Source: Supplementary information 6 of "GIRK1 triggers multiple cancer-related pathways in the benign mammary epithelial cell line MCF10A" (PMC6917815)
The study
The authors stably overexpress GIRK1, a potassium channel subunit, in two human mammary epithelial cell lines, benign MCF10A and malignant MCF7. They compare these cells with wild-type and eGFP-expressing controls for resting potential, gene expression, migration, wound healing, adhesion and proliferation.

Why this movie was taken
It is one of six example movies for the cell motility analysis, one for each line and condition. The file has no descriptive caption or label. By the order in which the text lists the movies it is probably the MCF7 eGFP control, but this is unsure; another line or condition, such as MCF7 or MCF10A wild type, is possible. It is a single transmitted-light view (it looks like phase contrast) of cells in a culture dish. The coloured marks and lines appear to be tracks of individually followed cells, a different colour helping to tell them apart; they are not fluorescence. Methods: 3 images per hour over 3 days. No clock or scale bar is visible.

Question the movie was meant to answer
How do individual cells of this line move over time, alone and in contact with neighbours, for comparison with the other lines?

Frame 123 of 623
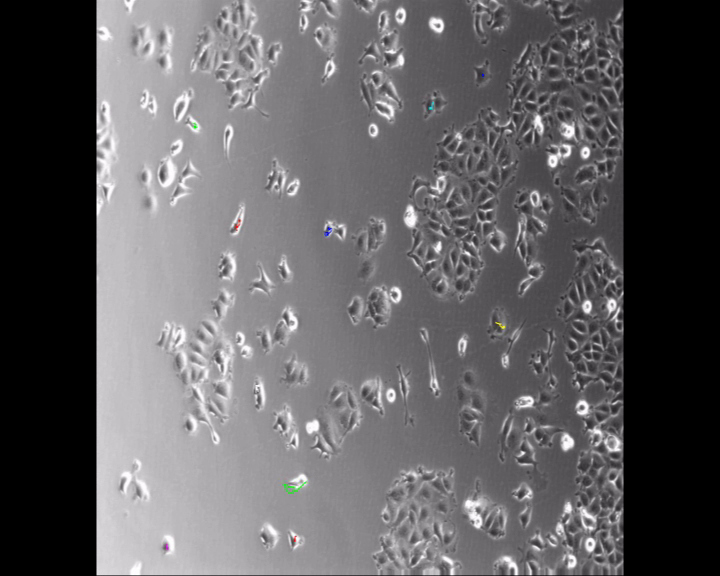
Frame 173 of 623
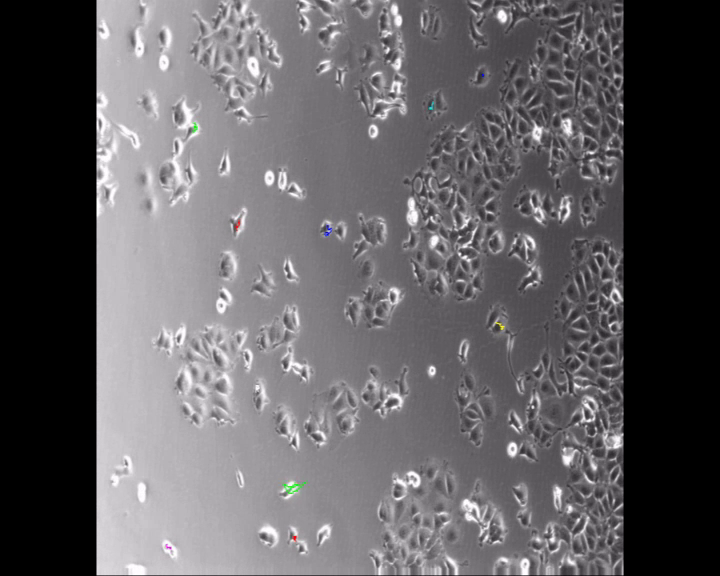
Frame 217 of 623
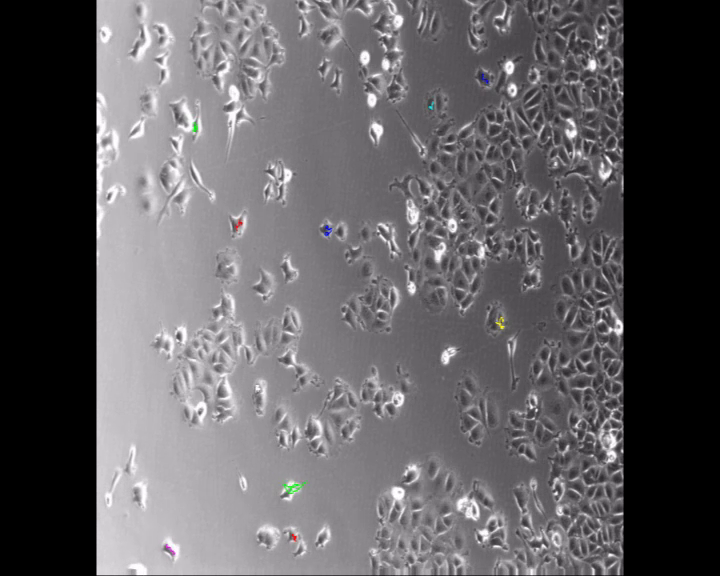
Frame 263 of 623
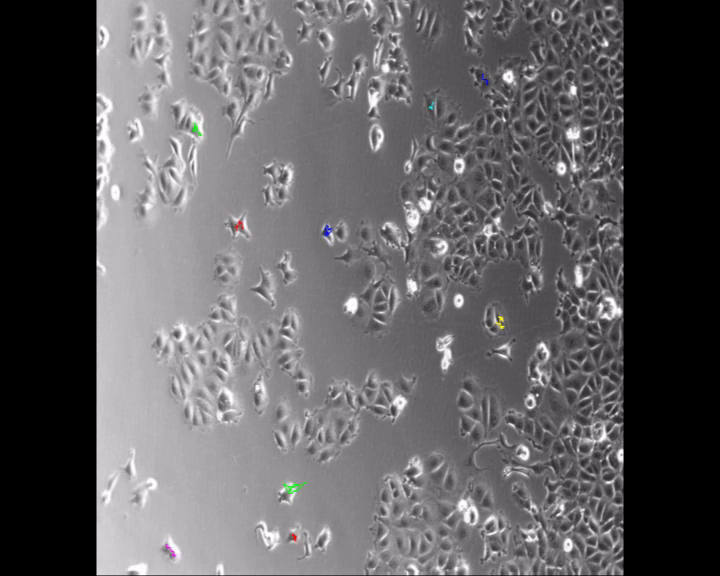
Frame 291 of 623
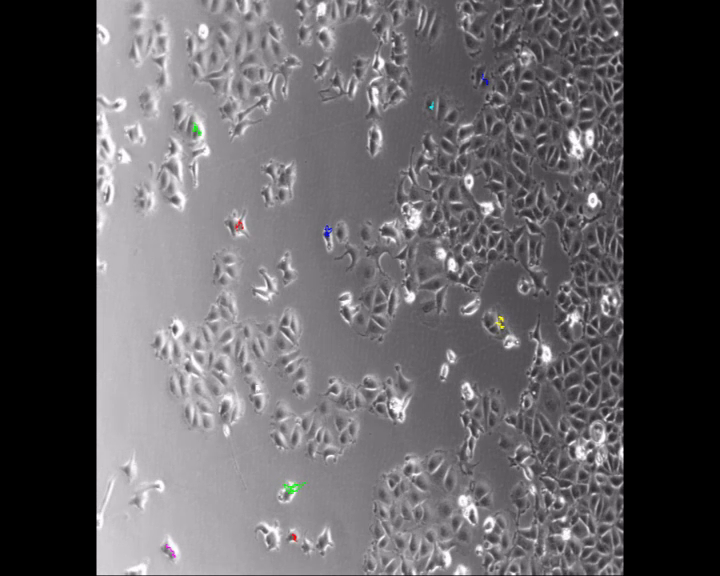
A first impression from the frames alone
The long-lived ring body sits where a bright clump has stood since about frame 107. Seen: a bright, often two-part clump is on the island margin by frame 107. It stays at nearly the same place through 263 and 338, becomes a ring with a round centre at 391-409, then an oval with a bright curved cap or core (473-623). Flat neighbours curve around it late on. The notes date the ring to 391; continuity of place suggests a history about twice as long, roughly 48 h at the stated rate. Known: mitotic rounding lasts far less. Inference: a poorly attached or dying clump may have been partly engulfed (cell-in-cell), or one cell may have become vacuolated. Clump and ring could also be different cells at one site.

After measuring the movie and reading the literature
Long-lived bright clump becomes a ringed body
In one time-lapse of probable MCF7 breast cancer cells, a cell that rounded up and apparently divided stayed as a bright clump at the colony edge for about a day, then gave way at the same place to an oval ring holding a bright body for about another day, which may be a known form of one cell or its remains lying inside another.

This is one event at one site, without labels; enclosure of one cell by another is untested and cannot be tested on this movie.

The first reader claimed that a ring body seen late in the movie stands where a bright clump had stood since about frame 107. That is right, and the history can be taken further back.

The file repeats each image, so its 623 frames hold 175 distinct images; at the stated 20 minutes they cover about 58 hours. At the left edge of the largest island a spread cell rounds up at frames 51-77 and is two-lobed at 81, as a dividing cell would be. It does not settle down again. By frame 105 it is a very bright two-part clump, and between 217 and 335 it becomes granular and multi-lobed. It then dims, leaving a crescent on one side, and at 373-391 a round body with a rim appears in the same place. From then to the end, about 23 hours, there is an oval holding a bright body that, by eye, lies at different points within the rim, latterly with concentric rims around it. A bright object is present in 165 of 165 images from frame 37 to the end, though it shifts by about one cell diameter. Drift cannot explain it.

Among 1,140 bright tracks in this movie the median lasts 4 images, whereas this one lasts 165, the longest. Mitotic rounding is therefore not the whole story. But long brightness is not itself special: in two sister movies that look like the same line, some round cells stay bright throughout. Nor is the ring a usual end: 1 of 8 long tracks viewed here became one, and none clearly among 15 viewed in MOESM3 and MOESM4.

The best account is a cell-in-cell structure: division products that failed to respread, partly degenerated, and were enclosed by a neighbour or by each other. I give this 50 percent, without being able to separate live entry from engulfment of a dying cell. Three things count against it. The clump nearly fades at frames 341-373, so the cells may have changed. A capped oval in MOESM3 formed beside debris on bare plastic, so a cap needs no surrounding sheet. And my attempt to measure movement inside the rim failed.

I found no mention or plot of it in the source paper's searched text or the figures opened. The process itself is known: adherent MCF7 cells form cell-in-cell structures around mitosis (PMC5505699), and the last stage of entosis in MCF7 monolayers lasts over 24 hours (PMC5624876). Only the delay of about 28 hours between two-lobed stage and ring is left as possibly new, and it rests on one event.

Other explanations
1. One degenerating or vacuolated cell, or a daughter pair, with a large vacuole making the cap and nothing enclosed (0.25). For: the MOESM3 capped oval on bare plastic. Against: an apparently separate, shifting core and concentric rims, by eye.
2. Different cells at one site: the clump is cleared at 341-373 and another cell rounds or piles up there (0.15). For: the minimum of refractile area and rapid shape change at 373-391; centroid drift of one cell diameter. Against: a crescent or bright part is present in every image.
3. A dead clump lying on the sheet (0.1). For: very refractile, granular and multi-lobed at 217-335. Against: it dims and becomes bounded by a rim fitted among the neighbours for about 23 h. Not excluded without a stack.
4. Prolonged mitotic rounding: not the whole account. The median bright episode is 4 images, and the two-lobed stage is passed at frame 81.
5. Drift, splicing or tracking marks: excluded; no coloured marks are seen at this site in the crops.

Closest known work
Nearest: PMC5505699 (opened, relevant passages), Mitosis can drive cell cannibalism through entosis. Adherent MCF7 cells make cell-in-cell structures under basal conditions, coincident with division; in Cdc42-depleted 16HBE cells, daughters may enter each other and then a neighbour. Same: probably the same line, adherent, two-lobed rounding first. Differs: entry there is during or shortly after mitosis and is shown with membrane and DNA labels; here about 28 h (84 images, frames 81-381) pass between the two-lobed stage and the ring, with a clump between. That delay, in one unlabelled event, is all that is left as possibly new.
PMC5624876 (opened, passages): entosis stages in adherent MCF7 and A431; stage durations 1, 7, 3, 3 and over 24 h; 9 of 13 inner cells degraded, 4 exited. Same: long-lived body inside a vacuole of adherent MCF7. Differs: no long external clump phase in the passages read.
PMC6695441 (abstract only): non-professional phagocytosis is general in normal tissue cell lines and long described in cancer cells. It would cover engulfment of a dead clump.
PMC4983040 (abstract opening only): KCNJ3 splice variants in MCF-7; nothing on this event in what I read.

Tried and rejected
An ellipse fit to the rim, to measure movement of the core inside it, missed the visible rim in many images and was not used. Template matching for ring bodies in all four motility movies gave the target as the strongest match in this movie, partly because the templates come from it, and hits of 0.72-0.81 elsewhere, some at one place for many images; I did not inspect those, so this is not a test of absence. The first lifetime script returned nothing and was rewritten. Persistence alone was rejected as a sign of anything unusual: in MOESM3 and MOESM4 at least three and four tracks stay bright for the whole movie. The first tracker gives small or no blobs before frame 37, when the cell was still spread.

